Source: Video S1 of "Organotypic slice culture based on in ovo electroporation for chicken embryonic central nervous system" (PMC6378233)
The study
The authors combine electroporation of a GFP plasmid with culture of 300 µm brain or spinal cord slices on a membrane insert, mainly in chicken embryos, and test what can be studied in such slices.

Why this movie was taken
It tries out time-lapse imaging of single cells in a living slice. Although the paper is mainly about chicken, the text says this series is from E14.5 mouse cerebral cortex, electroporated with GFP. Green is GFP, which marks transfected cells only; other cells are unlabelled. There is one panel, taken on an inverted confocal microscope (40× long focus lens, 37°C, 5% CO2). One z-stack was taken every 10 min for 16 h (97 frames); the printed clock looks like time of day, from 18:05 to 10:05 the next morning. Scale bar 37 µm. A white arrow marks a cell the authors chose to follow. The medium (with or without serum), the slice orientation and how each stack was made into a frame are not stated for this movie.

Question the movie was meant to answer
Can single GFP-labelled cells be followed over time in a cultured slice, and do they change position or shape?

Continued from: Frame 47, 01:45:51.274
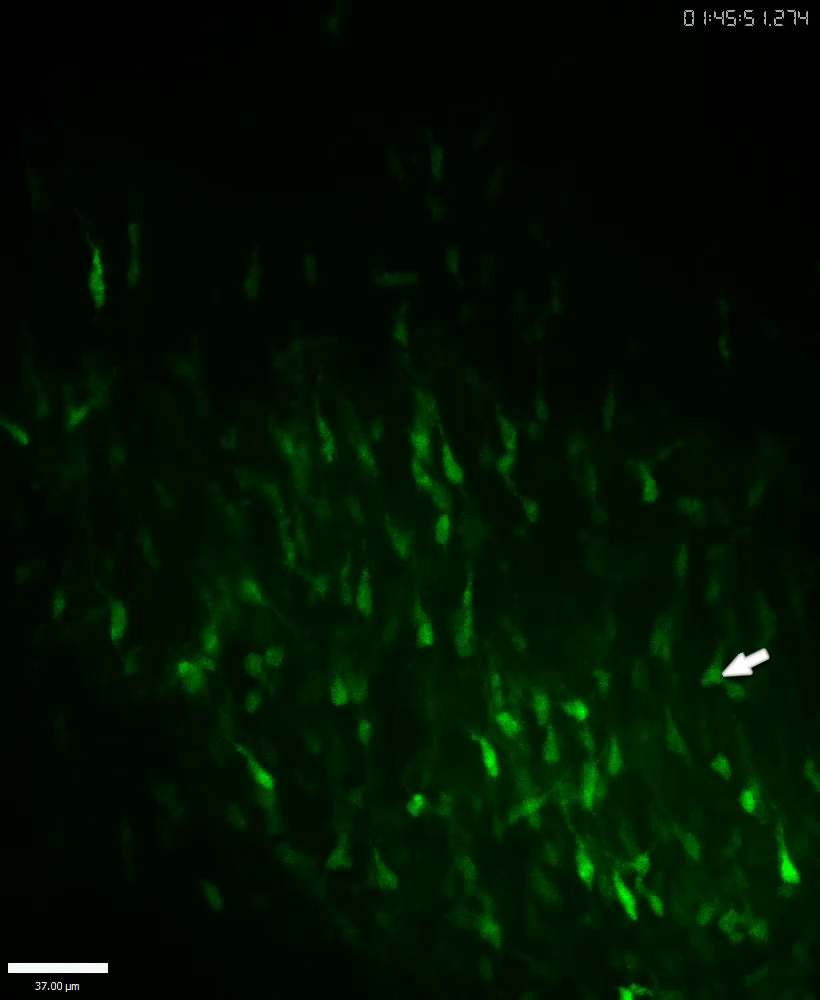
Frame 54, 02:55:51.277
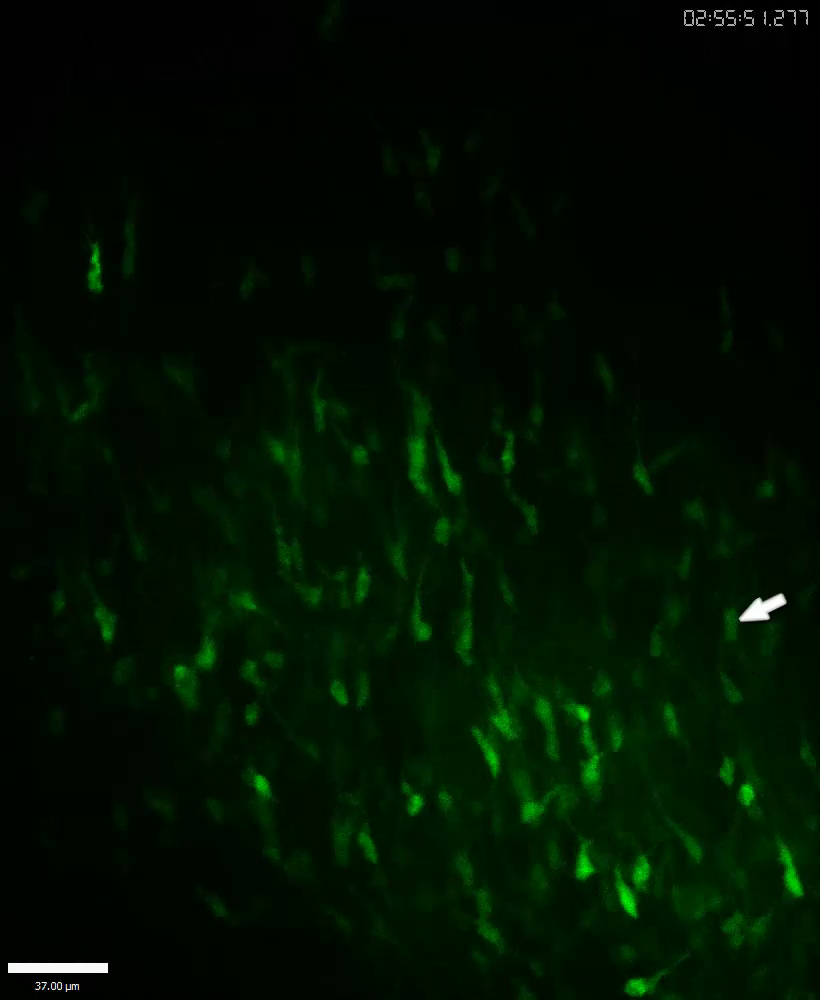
The arrowed neuron ends its long pause in three stages: a narrow upright swelling appears ahead, its soma elongates, and then it translocates. From about 01:55 a faint, narrow profile brightens about 15–18 µm ahead, in line with the leading process, while the squat soma shrinks and dims. At 02:45 the soma stretches into an upright wedge reaching almost to that profile. At 02:55 the wedge is gone and a brighter, wider oval fills the profile's place, about 12–13 µm beyond the wedge's middle and 17 µm beyond the soma of 02:35. The GFP signal lost from the wedge is roughly matched by the gain in the oval, while the labelled neighbour just below changes little. That favours one cell moving its body forward over the marker shifting to another neuron, although an overlapping faint cell is not excluded. The order matches swelling of the leading process, nuclear elongation and nuclear movement described in cortical neurons (PMC5532600), with the nucleus itself unlabelled here. The neighbour below stretches into a spindle and should not be mistaken for a trailing part.

The probable follower advances about 5 µm and becomes a compact spindle, completing the cycle its taper suggested. Lower in the crowd, one neuron shows a long, thin leading process while its soma barely moves. A brighter cell thickens the base of its process without bringing its rear forward. Front remodelling and soma transport therefore remain separable, with variable delays between them.

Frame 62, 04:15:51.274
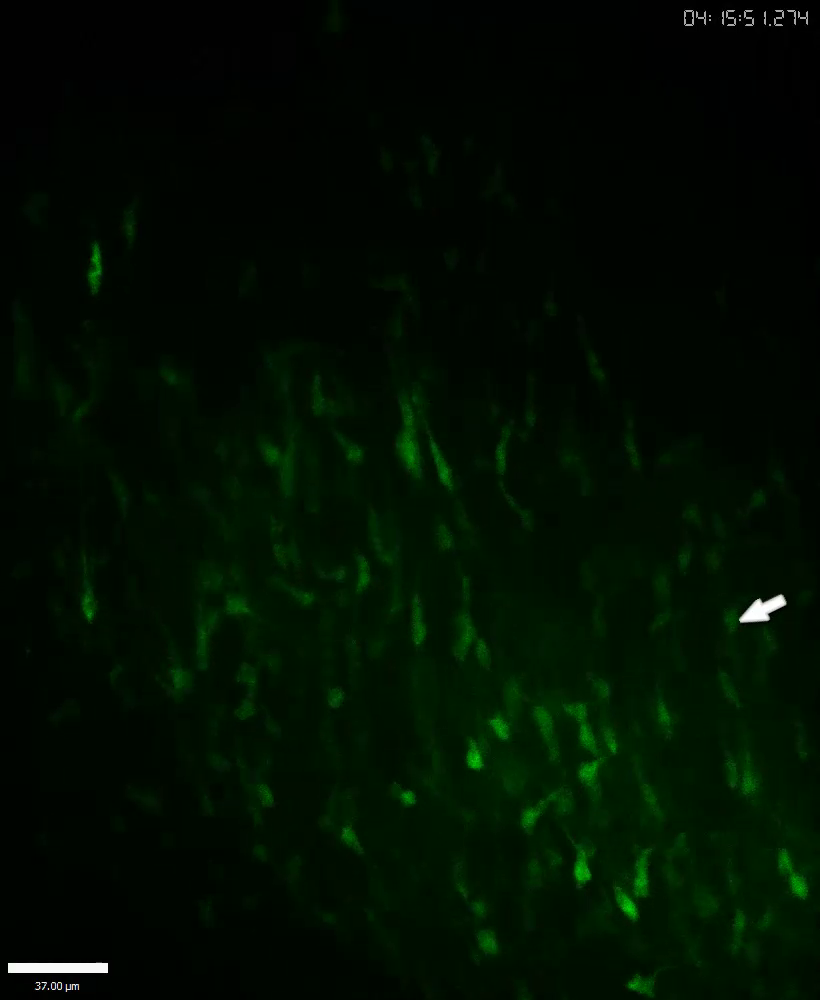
The arrowed neuron has paused again after its jump: its faint oval soma gains no clear distance in 80 min, and the spindle just below also holds its place. A long pause after a burst fits saltatory migration. The oval dims with the rest of the field, so its identity still rests on the matched loss and gain of signal at the jump.

Lower in the crowd, the neuron that had a long, thin leading process before its soma moved now travels about 20–25 µm along that path. It advances until 03:25, stalls until about 03:45, then moves roughly 12 µm by 04:05 and becomes slender. This two-step run fits repeated nucleokinesis, with the process setting the route in advance.

Nearby, a slender neuron separates from a stationary neighbour and climbs about 14 µm, mostly after 03:25. The elongated shape it came from was therefore probably two overlapping cells. By contrast, an adjacent spindle shortens into a compact teardrop by 03:45 without advancing, so shortening need not accompany forward transport. Overall dimming makes lost fine processes unreliable evidence of retraction.

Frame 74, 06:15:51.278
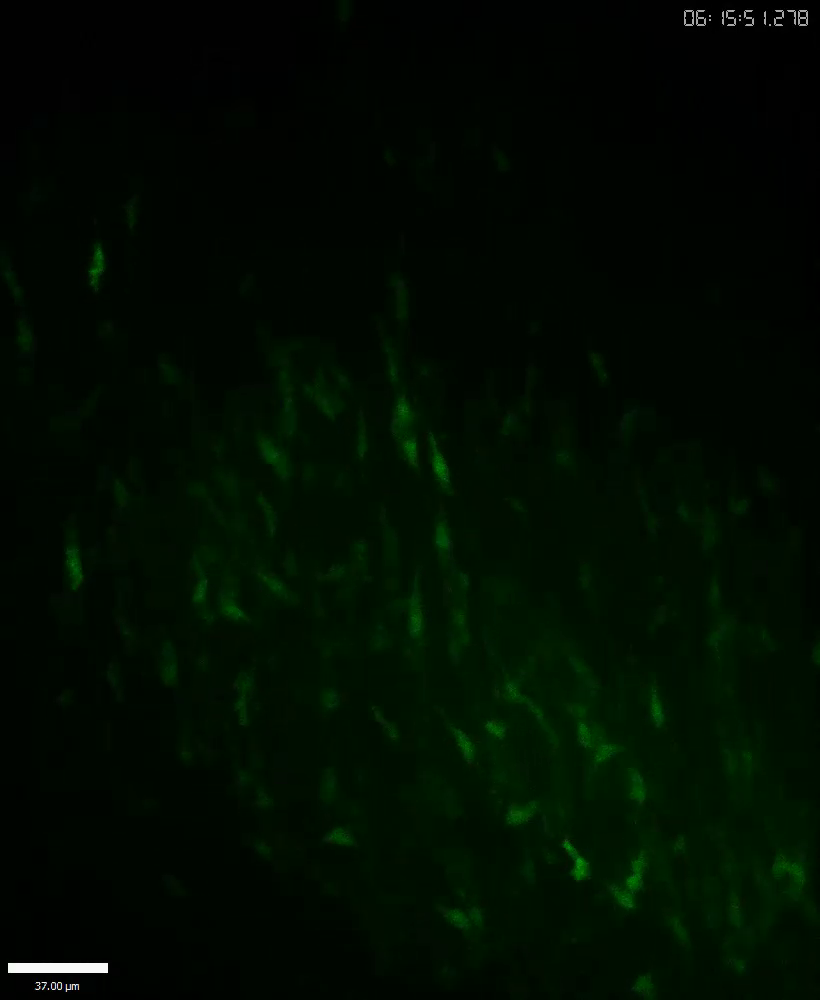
The arrowed neuron never visibly resumes its climb, but a neighbour climbs up beside it. The authors' arrow is gone by 05:15, yet a faint rounded profile stays at the marked place until about 05:55, so the cell was probably still paused there. From about 05:25 the spindle below, which had waited behind a thin strand running past the marked soma, moves roughly 13–15 µm up that strand by 06:15. The two profiles then blur together and can no longer be told apart, so the arrowed cell's fate is unknown: loss of GFP signal or focus does not show death or arrest.

Other neurons still migrate. On the opposite flank of the field, a teardrop neuron with a long leading process holds nearly still until about 05:15, then carries its soma roughly 14 µm toward the probable pia and becomes a spindle, consistent with delayed nucleokinesis along a ready-made path. In the crowd, a wedge-shaped cell instead creeps about 8 µm in small increments.

Nearby, a bright cell thickens the base of its leading process while its soma stays in place and becomes smaller and more angular; cytoplasm has perhaps moved forward without the nucleus. Another turns into a sideways oval by 05:15 and loses its visible process, probably weakening its radial polarity.

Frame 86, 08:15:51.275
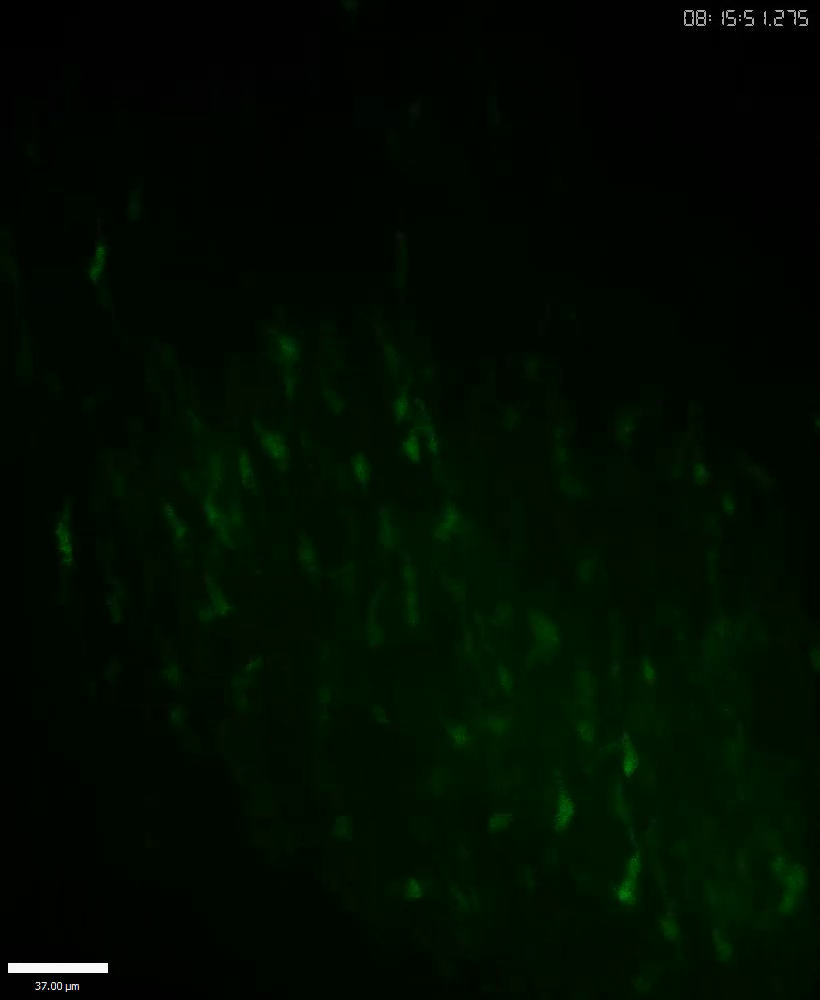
The bright neuron low in the crowd, probably the one that earlier thickened its process base without advancing, now brings its soma forward and changes course. It rounds behind a thin process by 06:35, becomes a spindle by 06:55 and moves roughly 10 µm by 07:15. It then slows and broadens, and a new process appears on the other side of its front. By 08:15 its soma has moved several micrometres more and tapers upright. It has probably replaced one leading branch with another, redirecting nuclear transport, though GFP does not show the nucleus or the centrosome.

Nearby, a lumpy profile, possibly two overlapping cells, resolves into a spindle with a long, thin process toward the probable pia while its rear barely moves. The neuron ahead creeps about 10 µm without an obvious jump.

The opposite-flank neuron gains another 10 µm or so, while the bright sparse-side cell stays put. Migration still varies from cell to cell after 14 h in culture.

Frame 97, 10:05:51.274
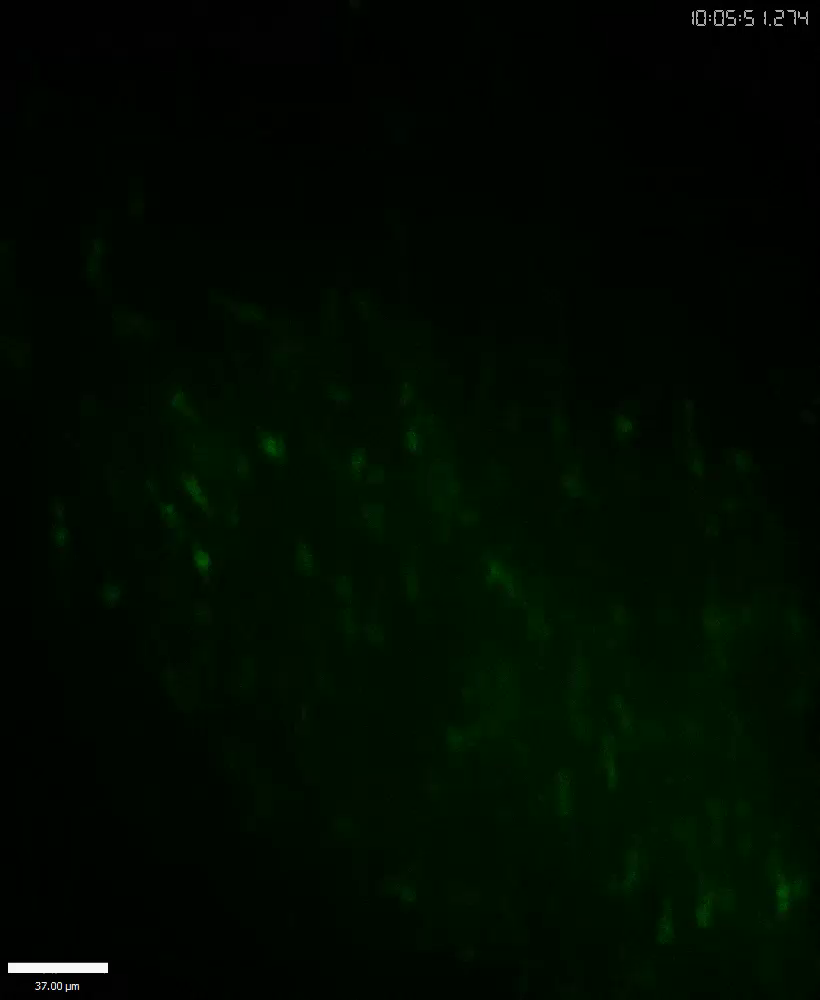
Neurons are still translocating at the end of the 16 h, some obliquely rather than straight toward the probable pia. At the leading edge of the opposite flank, a neuron first points a process sideways, then changes from a compact soma to a slanted spindle and shifts about 20 µm sideways and forward, mostly between 08:45 and 09:45. Its axis swings from about 20° to about 60° away from the main direction of travel. Neighbours on that flank also lean the same way, but mostly by 10–40°, so it probably turned its leading process off the local route, and some of the slant may follow the curve of the tissue.

A pale mid-field soma holds until 09:05; by 09:25 a brighter, forked end lies about 25 µm away, joined to the old position by a faint streak. This could be a rapid nuclear step, but a second cell brightening is possible.

Deeper on the same flank as the slanted spindle, a wedge-shaped neuron advances about 15 µm, mainly after 09:05, and ends compact, as if its rear has caught up.

The bright sparse-side cell dims in place, and fine processes fade across the field, probably through bleaching or focus loss. Individual cells can therefore be followed for hours, but not all to the end.

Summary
Newborn neurons in embryonic cortex typically extend a leading process, then bring the nucleus and soma into it in steps. In this slice that machinery kept running for 16 h, and cells stepped and paused out of phase. The arrowed neuron advanced with alternating stretching and soma movement, gaining roughly 35 µm by 23:25, about 6 µm per hour and similar to averages in comparable slices (PMC3904877). It then paused, drawing up its rear 5–6 µm by 01:05, until a swelling appeared ahead of it and its soma elongated. At 02:55 its body lay about 17 µm beyond its 02:35 position, and the matched loss and gain of GFP signal favours one cell over a tracking switch. It paused again; the arrow was gone by 05:15, though a faint profile stayed at the spot until about 05:55. Other neurons made faster steps, including about 15 µm by 21:35, roughly 20–25 µm by 04:05 along a process already in place, about 13–15 µm beside the arrowed cell by 06:15, and about 14 µm after 05:15 on the opposite flank. Some late movements were oblique. Signal faded strongly by 10:05, limiting the last hours. Nuclei, cytoskeleton and radial fibres were unlabelled, so nucleokinesis and glial guidance are inferred. Faster fibre-guided cortical neurons can make about eight steps per hour in culture (PMC2440755), so one 10 min interval may contain more than one step.

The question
Partly, with a clear yes for the first hours. Single GFP-labelled neurons can be followed in the slice, and they change both position and shape. The best evidence is the arrowed cell: oval at 18:05, a slender spindle farther forward at 20:55, and a squat body farther still at 23:25, while several neighbours held position, which excludes simple drift. Tracking over the full 16 h is not shown for this cell. It is faint at the 02:55 jump, where continuity is likely but not certain, and it cannot be separated from a passing neighbour by 06:15. By 10:05 dimming has removed most fine processes. One series also cannot show that speeds or routes match those in the living embryo.

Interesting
1. Front shape and soma transport seem loosely coupled. Tapering or process swelling preceded some advances (before 19:15, 23:05 and 02:55), was followed only by a partial rear advance at 01:05, and led to none by 21:35 in a deeper cell. The nuclear pull may need a separate trigger: in other work, reducing dynein or Lis1 left the swelling largely intact but slowed migration (PMC5532600). Confidence is moderate, because focus changes mimic tapering. Co-label centrosome and nucleus, image faster, and inhibit dynein or myosin II.

2. Some neurons redirect late: one apparently replaced its leading branch by 08:15, and another turned about 40° between 08:45 and 09:45, to a steeper slant than most of its neighbours. This could be normal exploration, local curvature of the route, or loosening contact with a deteriorating scaffold. Confidence is low to moderate. Label radial glia and compare turning in fresh and aged slices.

3. The bright sparse-side neuron looked almost stationary over single intervals but translocated slowly: its soma rear advanced about 13 µm between 18:05 and 04:15, nearly 10 µm of that after 00:05, beneath a long faint thread visible from 20:15. Some nearby cells held still, but a faint neighbour advanced at least as far after 00:25, so this region is not simply a zone of settled cells. It may be translocating slowly near the end of its route. Confidence is moderate for the movement, low for cause. Mark the pia and stain for layer markers and NeuN after imaging.

